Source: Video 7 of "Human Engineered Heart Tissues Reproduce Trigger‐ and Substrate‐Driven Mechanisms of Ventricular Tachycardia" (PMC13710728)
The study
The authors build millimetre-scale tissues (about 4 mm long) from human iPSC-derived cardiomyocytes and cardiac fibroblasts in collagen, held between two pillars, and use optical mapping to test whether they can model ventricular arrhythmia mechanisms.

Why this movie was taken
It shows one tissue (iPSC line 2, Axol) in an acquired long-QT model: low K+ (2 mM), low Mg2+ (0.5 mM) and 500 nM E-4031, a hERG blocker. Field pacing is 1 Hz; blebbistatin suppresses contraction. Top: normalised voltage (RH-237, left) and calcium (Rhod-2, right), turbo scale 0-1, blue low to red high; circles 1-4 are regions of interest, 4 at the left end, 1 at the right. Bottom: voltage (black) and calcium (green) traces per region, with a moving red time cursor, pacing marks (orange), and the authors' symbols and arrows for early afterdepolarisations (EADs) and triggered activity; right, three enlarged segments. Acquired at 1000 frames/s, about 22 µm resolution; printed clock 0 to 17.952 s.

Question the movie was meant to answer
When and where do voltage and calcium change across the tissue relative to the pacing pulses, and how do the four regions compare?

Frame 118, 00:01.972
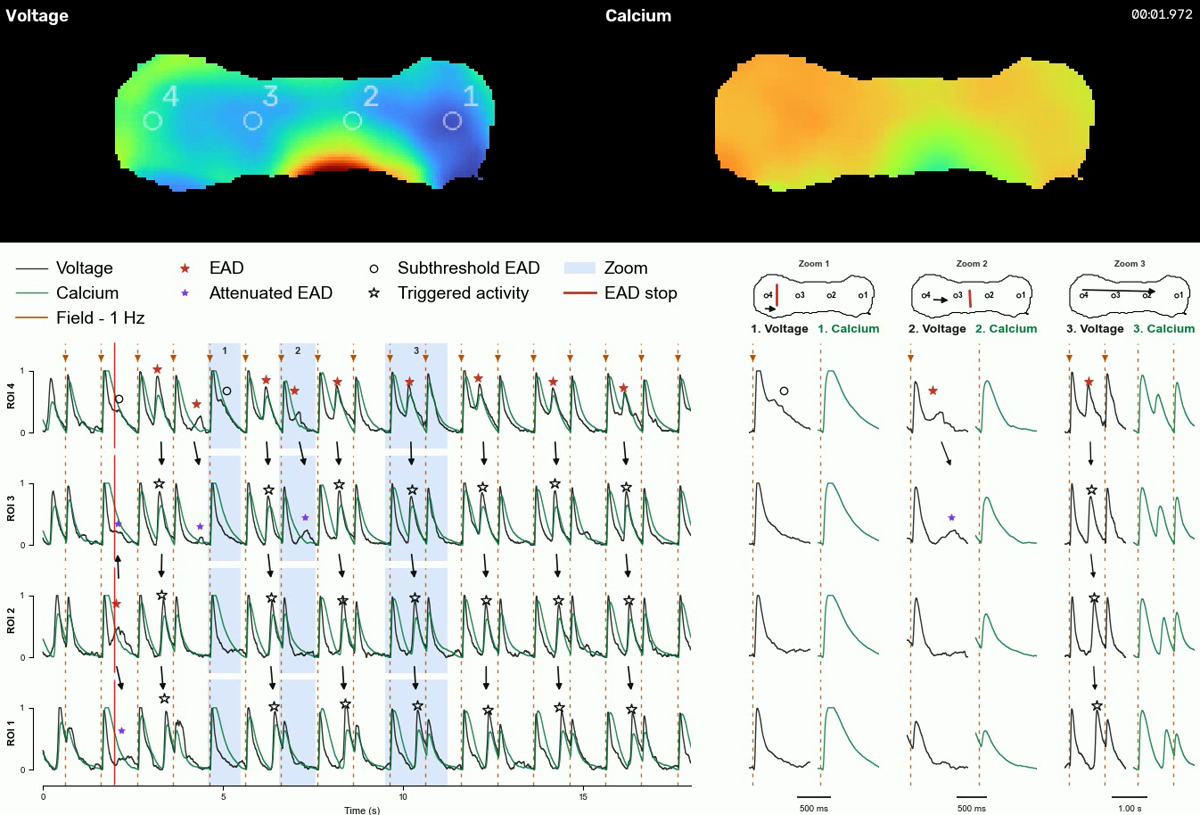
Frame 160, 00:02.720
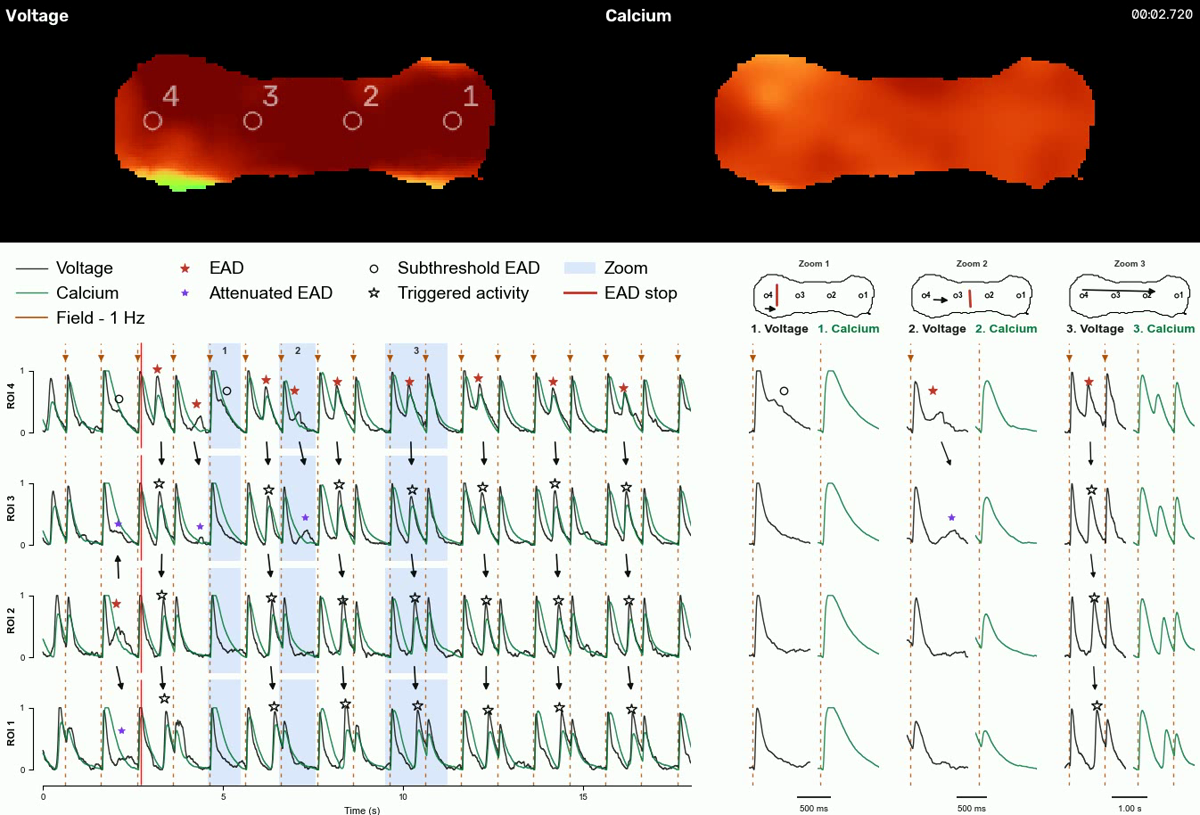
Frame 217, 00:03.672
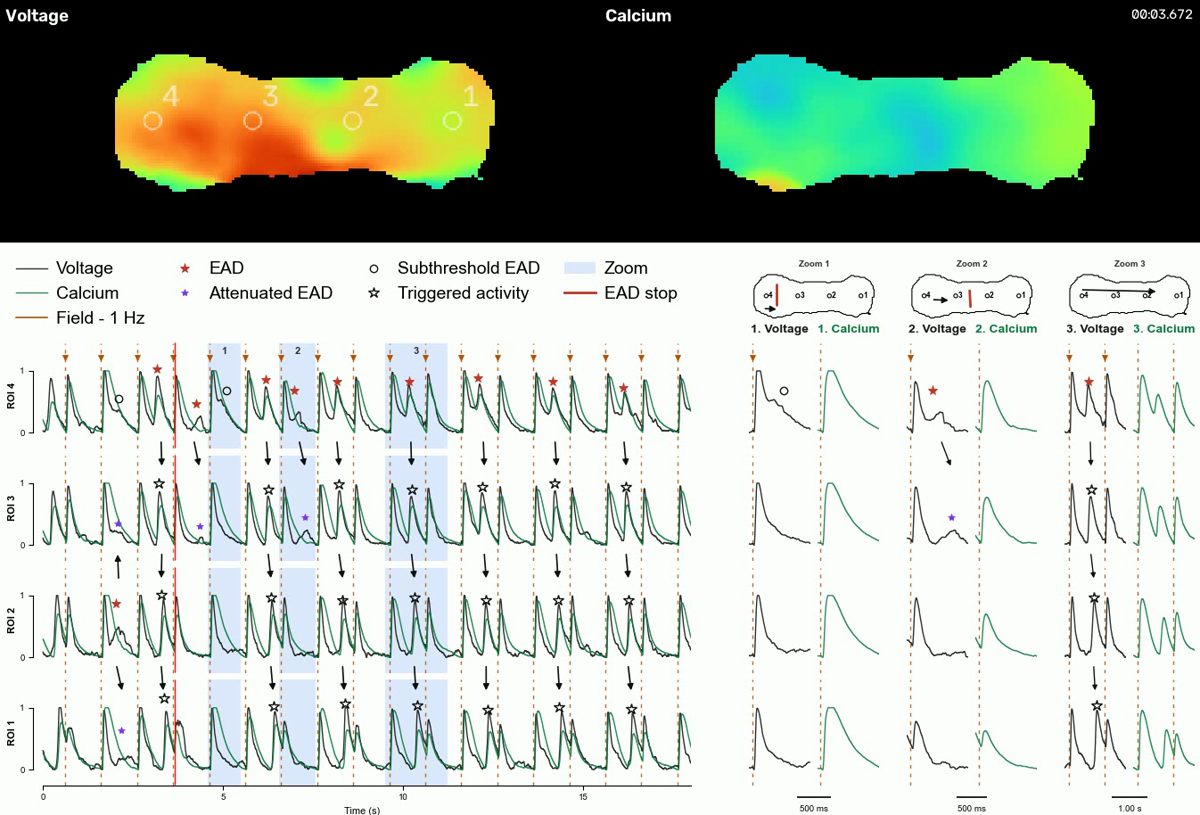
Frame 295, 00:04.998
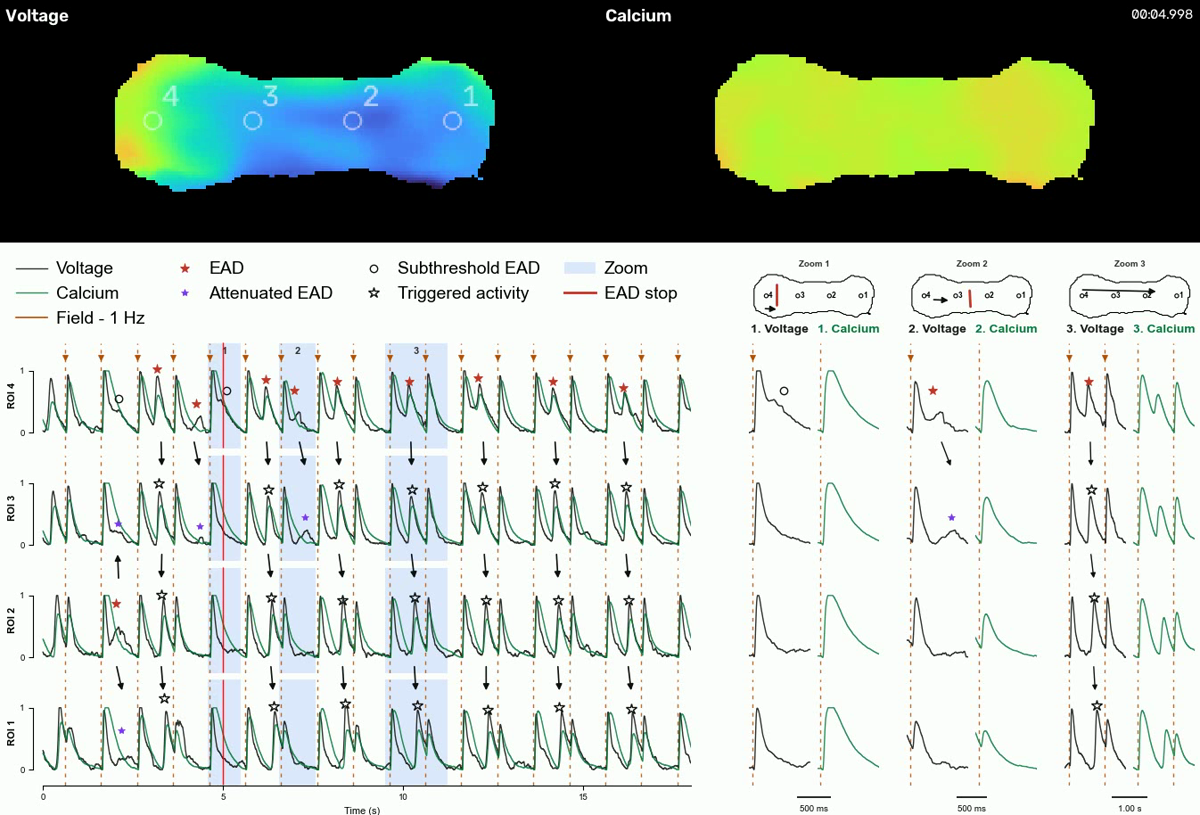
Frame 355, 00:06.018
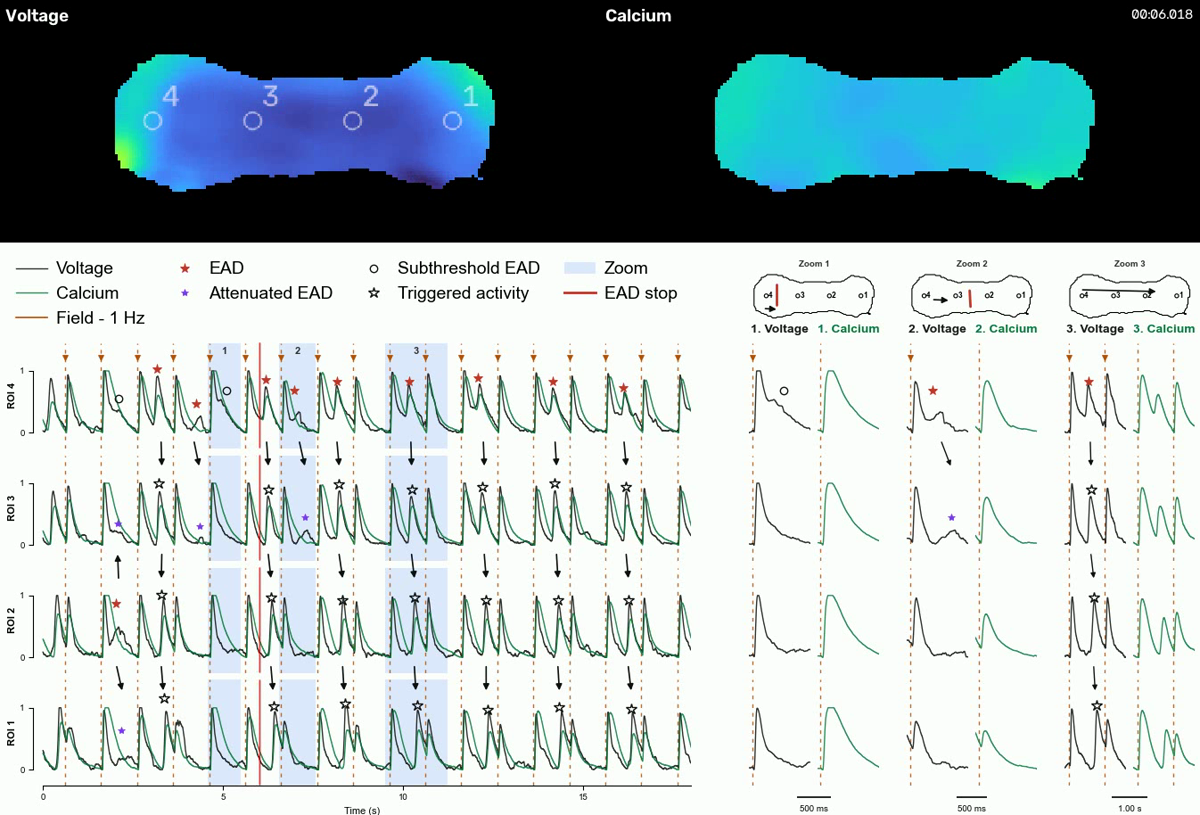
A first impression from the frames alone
Strong edge 'EAD' foci are mirror images in voltage and calcium, as a shared light loss would be. Seen: at 1.972, 2.040 and 4.080 s the focus is near maximal in voltage and is the local minimum in Rhod-2, with matching shape and boundaries. When the focus ends, the edge beside region 4 becomes a Rhod-2 maximum (4.624 and 11.016 s). Established: at the long emission wavelengths usually used, RH-237 dims on depolarisation and is therefore displayed inverted, whereas Rhod-2 brightens with calcium. Inference: any common loss of light (tissue moving out of the pixels, residual local contraction, or an object in the light path) would appear as depolarisation with a calcium fall. That explains both channels at once, more directly than bleed-through does. If so, the region 2 EAD marked at about 2 s and the failed EAD at about 4.1 s may be partly or wholly non-electrical. Captured beats carry a real Rhod-2 transient and are not threatened by this.

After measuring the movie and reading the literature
Failed afterdepolarisations look like shared light loss
In one long-QT heart-tissue recording, all three extra depolarisations marked as dying out locally coincide in place and time with a drop in the calcium dye's light, so they are probably a passing loss of fluorescence seen by both cameras rather than purely electrical events, while the extra beats that crossed the tissue look real.

What could not be tested comes first: raw fluorescence, movement of the tissue edge and an electrode recording are not available, so the cause stays an inference from one recording.

An early afterdepolarisation reopens calcium channels, so it should bring calcium with it, or at least not remove it. Most depolarisations in this tissue obey that: inside region 4, 26 of 29 voltage rises come with a calcium rise. The triggered beats that cross the tissue are among them and are not threatened.

The other 3 of 29 start at 4.01, 6.94 and 10.57 s, with Rhod-2 falling. A further focus beside region 2 at 2 s behaves alike. Three of these four foci are the three events drawn as attenuated EADs. At each, voltage rises at the lower edge while Rhod-2 sinks in the same place, and in 4 of 4 an offset step takes the two channels in opposite directions within one 34-ms interval. In 2 of 4 the 'EAD' is larger than any of 17 action potentials at the same pixels, which a partial afterdepolarisation should not be; the other two are not.

A shared light loss predicts this if RH-237 is displayed inverted, as is usual. Dye bleed-through is the serious rival. It is opposed by the voltage shoulder at 5 s, which leaves no calcium imprint (slope about zero), and by the lack of a clear calcium dip ahead of travelling waves, although coarse sampling could hide a brief one. That shoulder, marked as a subthreshold EAD, probably is electrical.

Several measurements are less helpful. The voltage-calcium ratio varies from about -0.05 to -0.33. Some ordinary beats also give negative correlations, so correlation alone proves nothing. The fixed-time test failed on the 10.6 s event (r 0.13). Faster calcium recovery at the 2 s focus is clear against neighbours but is one frame against its own other beats.

The pattern was absent in 3 of 3 other movies measured, one control and two long-QT, under a test that found three of the four events here. It therefore looks specific to this recording, and nothing follows for EADs elsewhere in the study; Supplementary Figure 8 shows in-phase calcium. Contraction, debris and fluid cannot be told apart. The bright Rhod-2 rim afterwards is real but probably helped by baseline fitting.

The paper says every voltage EAD coincided with prolonged calcium or a secondary hump; for these three the movie does not show it. Motion and light artefacts common to channels are well known. What is added is only that the attenuated EADs of this one example are probably an instance.

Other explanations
1. Real non-propagating EAD with ordinary Ca coupling, no optical loss (about 10%). For: timing in late repolarisation under hERG block; 2 of 4 foci within action-potential size. Against: 3 of 3 marked attenuated EADs have depressed C; 2 of 4 foci exceed the action potential; rabbit long-QT EADs are associated with a secondary Ca rise (PMC4395163).

2. RH-237 bleed-through into the Rhod-2 channel during a real EAD (about 10%). For: it also predicts a negative V/C ratio and zero lag. Against: during the voltage shoulder at 4.93-5.07 s V spans about 0.13-0.57 in the left half and the C slope is -0.03 to +0.03; ahead of travelling fronts at V 0.2-0.3 C changes by -0.01 to +0.11, though 34-ms sampling and smoothing could hide a short dip; it cannot explain foci above the action potential.

3. Rhod-2 bleed-through into voltage with locally fast Ca decay (about 2%). Against: E2 voltage rises by about 0.7 for a C change of about 0.4, whereas full Ca transients do not invert the voltage trace.

4. Baseline fitting or normalisation alone (about 3%). It can shape the rebound; simultaneous opposite steps in two separately processed channels are not expected from it.

Within the favoured class, contraction versus drifting object or fluid is undecided: one-off occurrence and rightward shift lean to the latter, onset 0.2-0.4 s after a beat to the former.

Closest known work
PMC10952556 (opened, passages), nearest: review of optical mapping in contracting hearts; artefacts common to two emission signals, including illumination, are attenuated by ratiometry. Same principle. Left as new: only its application to the attenuated-EAD events of this recording, using the sign of the second dye as the check.
PMC13370694 (opened, passages): ratiometry plus tracking validated against monophasic action potentials; motion affects repolarisation more than depolarisation. Whole contracting rabbit hearts, not two dyes.
PMC4395163 (opened, passages): rabbit long-QT with E4031 and low K/Mg, dual V/Ca mapping, secondary Ca rise associated with EADs; 15 uM blebbistatin. Similar condition, opposite Ca sign.
PMC10064840 (abstract opening only): aLQTS rabbit hearts, questions the role of EADs in tissue.
PMC8874316 (abstract opening only): V/Ca cross-talk removal.
PMC12919079 (preprint of the source): not available.

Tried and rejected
Searching for V rising with C falling over 68-136 ms gave many hits on ordinary Ca decay and ahead of waves, so it was dropped as evidence. Offset hits with positive slope are captured waves passing on. Fixed-time regression on E4 failed, r 0.13. Ca-decay shortening at E1 is too weak to carry weight. Edge registration impossible: mask fixed. Cryoinjury movie opened, not measured.

